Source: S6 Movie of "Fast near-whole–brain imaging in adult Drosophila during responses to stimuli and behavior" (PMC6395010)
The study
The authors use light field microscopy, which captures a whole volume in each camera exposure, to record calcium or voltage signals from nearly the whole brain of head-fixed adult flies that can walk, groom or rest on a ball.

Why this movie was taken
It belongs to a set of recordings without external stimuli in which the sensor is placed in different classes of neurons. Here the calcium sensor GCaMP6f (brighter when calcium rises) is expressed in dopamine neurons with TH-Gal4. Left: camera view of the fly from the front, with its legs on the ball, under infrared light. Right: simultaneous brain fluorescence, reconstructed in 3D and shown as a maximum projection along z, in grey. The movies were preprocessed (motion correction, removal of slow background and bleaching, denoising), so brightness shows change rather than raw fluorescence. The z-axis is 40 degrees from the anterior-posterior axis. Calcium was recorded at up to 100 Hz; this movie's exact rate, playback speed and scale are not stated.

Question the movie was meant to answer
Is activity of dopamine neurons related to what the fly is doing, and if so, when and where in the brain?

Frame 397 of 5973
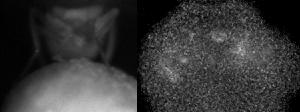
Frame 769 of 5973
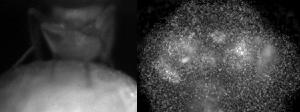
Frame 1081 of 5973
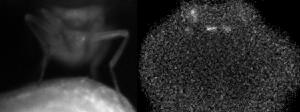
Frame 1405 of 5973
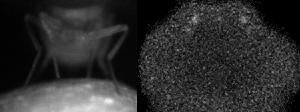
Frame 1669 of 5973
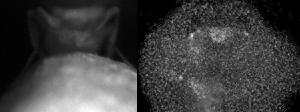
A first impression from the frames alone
A probable third dorsal pair is linked to movement and distinct from the two dorsal sites active at rest. Seen: during or just after bursts (341, 853, 1669, 2749, 2897, 3749, 5497) compact spots lie beside the ring at almost the same level as it. The second site active in stillness (2041, 4177, 4729, 5113, 5453) appears a little higher and more lateral, while the upper pair keeps its position. My notes grouped these spots as dorsal or compact sites, so some exceptions in which dorsal sites stay bright during movement may come from this other pair. Inference: neighbouring mushroom body compartments or other dopamine processes may have opposite movement preferences.

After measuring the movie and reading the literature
Ring dopamine cells' side branches light with movement
In this one fly, the small spots that light up beside the midline ring when it moves are distinct from the spots that flicker at rest, and they are most likely side branches of the same dopamine neurons that fill the ring, as the paper's own Figure 6 already shows.

First, the limits. This is one fly in a flat projection; depth and cell type could not be tested, and walking was not separated from grooming. 

When the fly moves, a ring at the dorsal midline lights up, with small spots to either side. The first reader asked whether these differ from a second pair, slightly higher and more lateral, that flickers at rest. They do. 

Movement-minus-rest maps peak at (54,35) and (109,33); resting maps peak at (50,30) and (112,29). On the left, frame-by-frame peaks fall into two groups; on the right the split is blurred because the second site is dim. The brain outline moves about 0.1 pixel, far below the 5 to 7 pixel offset. 

Over 20 movement bouts the lower spots rose in 18 (left) and 17 (right), both in 16. The second pair rose in only 8 and 7, the uppermost in 4 and 5. Four weak bouts lacked a bilateral rise of the lower spots, and the ring barely rose in them. Of seven frames the reader named, six show the pair clearly; 2901 is mainly left-sided. The second pair is close to indifferent to movement rather than opposed to the lower spots: correlations are weakly negative at most, and joint lighting is near chance. 

What are the lower spots? Bout by bout their size follows the ring (r = 0.96 and 0.92), unlike the second pair (-0.02 and -0.11). With ventral brightness and motion removed, frame-wise correlation is 0.75 and 0.70. Among 1,829 locations tested alike outside the ring, the 99th percentile was 0.38, and the 19 highest values lie on these spots. This suggests one cell type for ring and spots. Known anatomy fits: PPM3 dopamine neurons innervate the ellipsoid body ring and the paired lateral triangles, or bulbs, and stimulating them promotes locomotion; in these cells, renamed ExR2, ring and bulb signals are highly correlated. Identity remains inferred. The reader's first idea, neighbouring mushroom body compartments with opposite preferences, is less likely for these spots; the second, 'other dopamine processes', fits. 

The paper already shows this. Figure 6 uses the same recording, and bout times align by eye. One component is a ring with flanking spots, locked to walking and matched to a single TH neuron; another shows the other lateral pair, not tied to walking. Similar maps appear in S19A, S19B and S26B, and a 2023 paper again lists a walk-correlated ellipsoid body dopamine component. S7 was too coarse to test. 

The still-frame observation was right, but it is plotted in the paper and its biology is established. What remains is only the explicit count.

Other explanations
1. Another mushroom body compartment with the opposite movement preference (the reader's first inference): about 7%. For: walk-correlated compartments such as gamma3 are known, and the spots lie near the lobes; left third and second sites are weakly negative (-0.14). Against: bout sizes follow the ring at r=0.96/0.92; Fig 6 puts flanking spots in the ring component. 
2. Residual brain motion shifting the second spot: under 1%. Shifts are around 0.1 px against a 5-7 px offset. 
3. Global walk brightness or reconstruction spread from the ring: about 2%. Brightness and motion removed, the link stays and is confined to the spots. Counter-evidence: the right ventrolateral spot also keeps a weak link (0.24). S12 shows horizontal aliasing lines as a known artefact, but these would not give compact spots at two heights. 
4. Different dopamine neurons recruited together with the ring cells: about 3%; cannot be excluded from one projection.

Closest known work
Nearest: PMC6395010 (opened), same recording; ring plus flanking spots plotted as one walk-locked component (Fig 6). Left as new: only the explicit numbers contrasting it with the second pair (18/20 and 17/20 against 8/20 and 7/20 bouts); no new biology. 
PMC2848596, Kong 2010 (opened by passage): TH PPM3 neurons innervate ellipsoid body ring and lateral triangles, and activating them promotes locomotion. Same anatomy; the passages read do not include recording during walking. 
PMC9729112, Nature 2022 (opened by passage): ExR2 = PPM3-EB; activity rises with rotational speed; ring and bulb signals highly correlated. Same link, with a specific driver. 
PMC10168698, Aimon 2023 (opened by passage): walk-correlated EB-DA-like component and mushroom body gamma3 in dopamine neurons, across flies.

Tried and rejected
Brain motion as cause of the offset: rejected. Global brightness or motion as cause of the ring-spot link (partial correlation, circular-shift null, 1,829 control locations): rejected. Strict opposition of third and second site: not supported; partial r -0.14 and -0.08, joint lighting near chance. Clean two-cluster split on the right: not obtained. S7 as a replicate: too coarse. Saturation: few pixels in few frames reach 250, at the strongest bouts, so the largest amplitudes are lower bounds.

